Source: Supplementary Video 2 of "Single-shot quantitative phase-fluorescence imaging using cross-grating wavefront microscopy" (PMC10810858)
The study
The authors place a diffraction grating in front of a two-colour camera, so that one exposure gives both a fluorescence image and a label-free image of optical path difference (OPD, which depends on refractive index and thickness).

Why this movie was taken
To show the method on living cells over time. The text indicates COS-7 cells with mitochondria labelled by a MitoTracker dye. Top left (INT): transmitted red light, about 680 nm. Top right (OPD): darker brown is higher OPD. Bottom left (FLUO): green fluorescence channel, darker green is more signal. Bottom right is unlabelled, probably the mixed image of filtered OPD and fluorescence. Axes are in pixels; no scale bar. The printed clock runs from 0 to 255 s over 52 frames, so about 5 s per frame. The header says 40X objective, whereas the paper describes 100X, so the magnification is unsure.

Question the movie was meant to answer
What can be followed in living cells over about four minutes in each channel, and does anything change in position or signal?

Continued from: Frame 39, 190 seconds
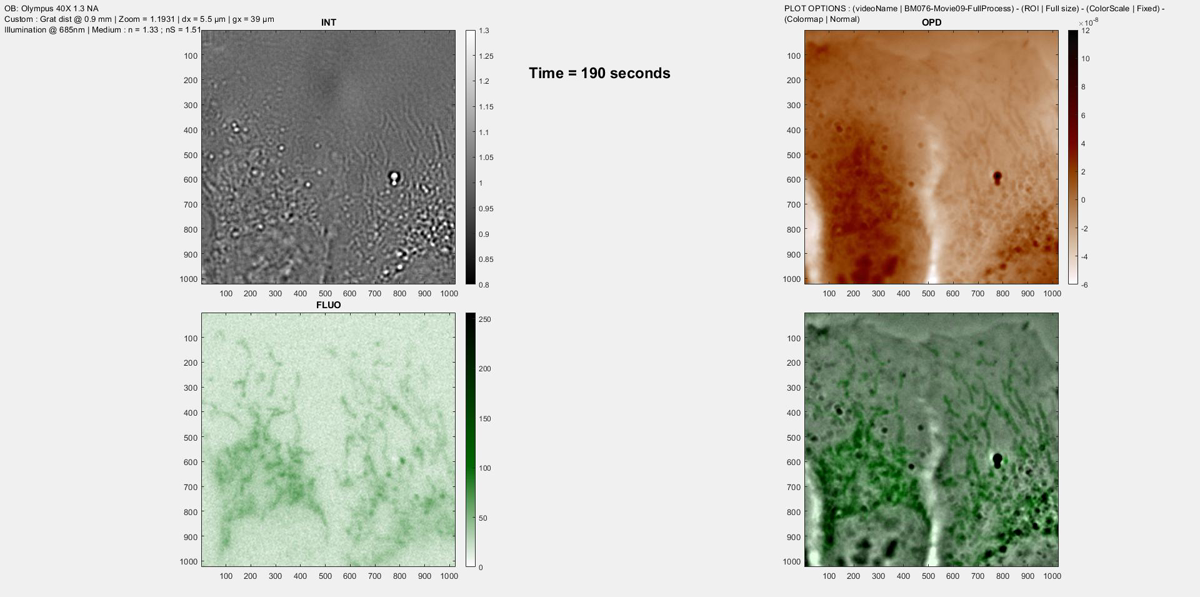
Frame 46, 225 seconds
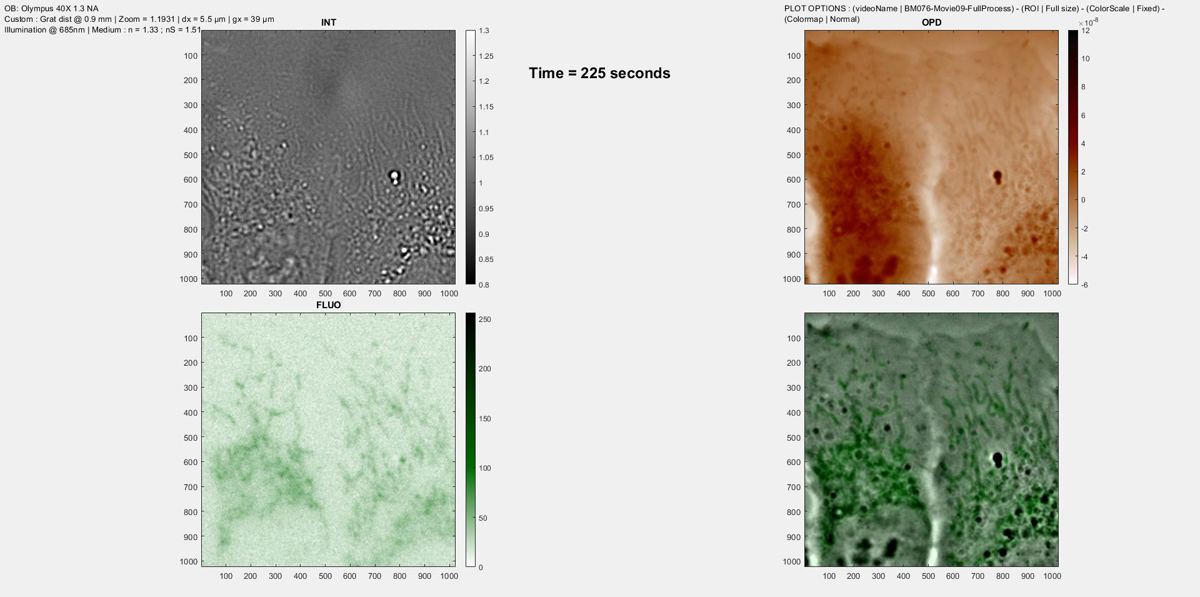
The right cell's smaller dense body briefly breaks contact with its neighbour. At 205 s it stands clear of the rear, with the centres about one and a half times as far apart as in contact, and by 210 s it is back. Separation followed by quick return shows the two had not fused and fits a flexible tether or a shared track, though chance re-encounter is possible.

The left cell's cleft-facing margin develops a rounded swelling beside the nucleus, slightly longer than the larger dense body. Its outline is clearest at 205 to 210 s and nearly gone by 220 s. OPD there exceeds that of the earlier empty cleft, so it probably holds cytoplasm, as a short-lived bleb or ruffle would; a vesicle seen in passing is an alternative. Illumination stress could promote blebbing, but nothing here tests that.

Along the left cell's cleft-facing flank, the granule nearer the lamella fades toward a pale ring by 220 to 225 s, while another beside the mitochondrial arc sharpens by 215 s, with little sideways movement. These opposite changes suggest individual movement through depth.

MitoTracker in the left perinuclear mass is down to about a fifth of its 5 s value, consistent with bleaching. Right lamellar mitochondria remain elongated, and the arc-like edge holds.

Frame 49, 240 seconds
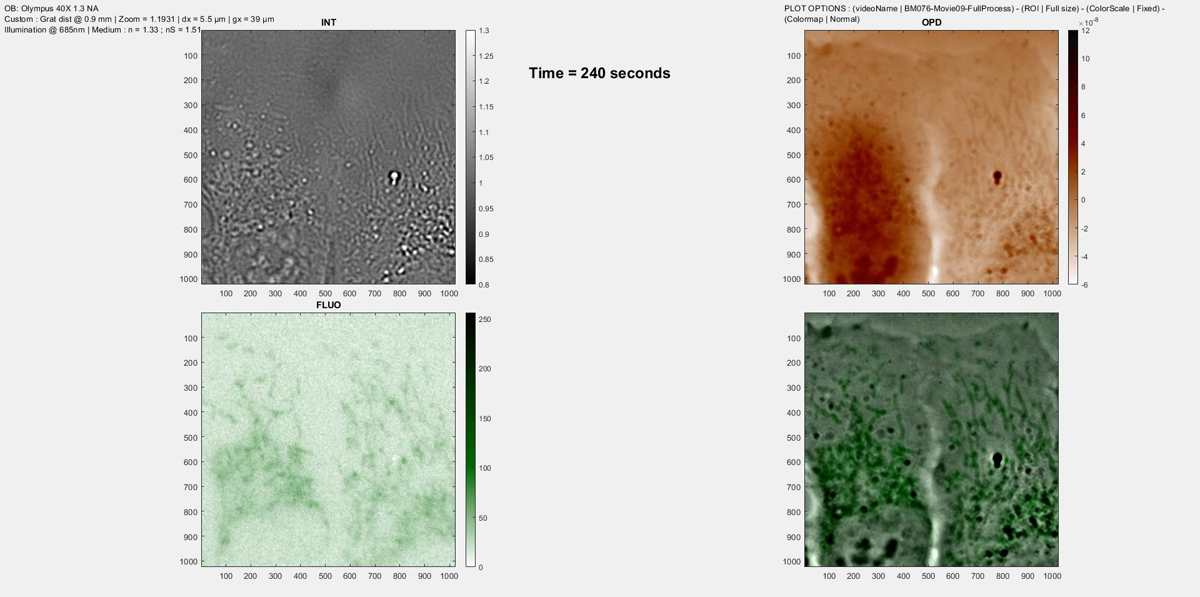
The two cells hold a stable layout while single organelles keep shifting. In the left cell, the granule near the cleft that had paled by 225 s regains OPD contrast at 230 to 235 s in almost the same place, then weakens again by 240 s. Granules around the right cell's nucleus keep their contrast overall during the same seconds, so this one is probably moving through the focal plane by itself; refilling and emptying of its contents within 15 s is unlikely.

The left cell's mitochondrial arc, though faint, can still be traced from the perinuclear mass around its dense granule, so the arrangement reached at 155 s has lasted more than a minute. In the right lamella, curved mitochondria seem to loosen into straighter tubules at 235 s, again suggesting flexing rather than net transport, but the weak signal limits this.

The right cell's smaller dense body tilts slightly toward the cleft at 230 s, then returns behind its neighbour, still consistent with confinement. The rounded swelling on the left cell's margin does not return.

MitoTracker is slightly fainter without filling the left nucleus, consistent with bleaching. The arc-like edge holds.

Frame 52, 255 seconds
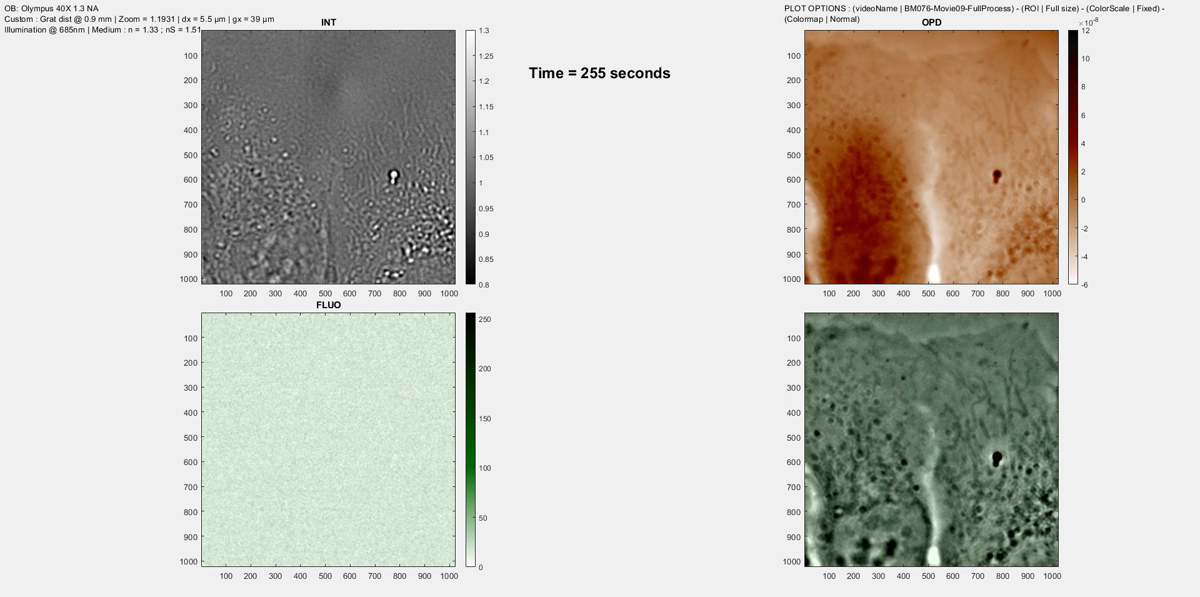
The mitochondria lose all visible MitoTracker signal in both cells between the last two frames, most likely because the excitation light went off. The signal falls exactly to the level of the blank first frame, whereas the left mass was still clearly above it at 250 s after more than four minutes of gradual fading. Bleaching or depolarisation would not readily remove it so completely and evenly. With the blank first frame, this supports the reading that the cells were already loaded, and it gives no information about membrane potential.

The mitochondria themselves remain: in the right lamella, elongated threads in the OPD-derived image keep the shapes that MitoTracker marked one frame earlier. Their own refractive index makes them visible without a label, while the left cell's crowded perinuclear mass is harder to resolve this way.

The cells change more in this last step than in any other. Left-cell granules rearrange about as much as they did over the preceding minute or more, the left part of the arc-like edge alters its curve, and the cleft looks smoother and wider near its base. A longer pause than the clock shows, or refocusing, probably explains much of this, so it should not be read as a sudden separation.

The right cell's smaller dense body swings toward the cleft at 245 s and is back behind its neighbour by 250 s, again fitting confinement.

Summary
Two neighbouring, probably COS-7, cells keep their overall organization while rearranging organelles locally. OPD reports packed material and thickness; MitoTracker identifies mitochondria: a dense perinuclear mass with lamellar tubules in the left cell, scattered rods and tubules in the right. MitoTracker appears between 0 and 5 s and vanishes between the last two frames, most likely because excitation was switched on and off. In between, the left mass loses about 80% of its signal while the haze over the nucleus falls in proportion, most consistent with bleaching. A branched mitochondrion in the left cell loses its link to the perinuclear mass by 95 to 100 s, comes apart at its branch point at about 135 s, and by 155 s appears rejoined to the mass as an arc. In the right cell, a beaded tubule gathers into a clump by 65 s and extends again by 115 s. The right cell's smaller dense body moves to its neighbour's cleft-facing side by 30 s, returns to the rear by 90 s and mostly rocks there, with a brief separation at 205 s. A rounded swelling forms on the left cell's margin beside the nucleus from 190 s and fades by 220 s. Granules gain and lose contrast, often individually, probably by moving through focus. The arc-like edge holds to 250 s, and neither cell visibly migrates.

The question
The movie answers partly. OPD follows cell outlines, the cleft, nuclei, dense granules and some mitochondrial threads, even in the first and last frames when MitoTracker is absent. Transmitted light shows granules and the margin swelling but is sensitive to focus. Fluorescence identifies mitochondria from 5 to 250 s; the mixed image relates them to unlabelled organelles. Positions clearly change: the dense pair differs at 0, 30 and 115 s, and mitochondria bend, shorten and change apparent connections. The cleft's lamellar end shifts toward the left cell by about one mitochondrial width between 115 and 150 s. The last frame differs from the one before by as much as frames half a minute to well over a minute apart, so a hidden pause or refocusing is likely and changes seen only there are unsafe. The movie does not measure membrane potential or prove fission, fusion or sustained transport, because two-dimensional imaging, bleaching and 5 s sampling leave alternatives. Speeds in micrometres are not given: if the axes count 5.5 µm camera pixels, the mitochondria would be about 1 µm wide at 100X but over 2 µm at 40X, which favours 100X without calibrating it.

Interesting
First, the right cell's smaller dense body leaves and returns to an almost stationary neighbour, drifting to about twice its contact distance at 45 s and separating again at 205 s for a single frame. This suggests a loose tether or shared track; the motion is well supported, the tether only suggested. Lipid droplets in starved cells also alternate between confined and active states [PMC10582609], but the identity of these bodies is unknown. Faster three-dimensional imaging with lipid-droplet, lysosome and microtubule markers, then nocodazole, would test it.

Second, a MitoTracker-positive spot stays at nearly the same offset beside the larger dense body from 5 to 245 s. It could be a mitochondrion held at a lipid droplet or lysosome, as known in other cells. The body leaves a faint pale imprint in the fluorescence channel even with excitation off, probably leaked transmitted light, whereas the spot needs excitation. Confidence is low to moderate, because projection or lensing of fluorescence could mimic contact. Confocal imaging with organelle markers or correlative electron microscopy would test it.

Third, the left cell's branched mitochondrion loses connections and then appears to rejoin within about a minute. Fission followed by fusion on this timescale is common in HeLa cells and mouse fibroblasts [PMC3359327]. The changes in shape are well supported, true exchange only moderately, because tubules can cross at different depths. Photoactivating matrix GFP in one arm would show whether contents mix, and DRP1 or mitofusin markers would place the machinery.

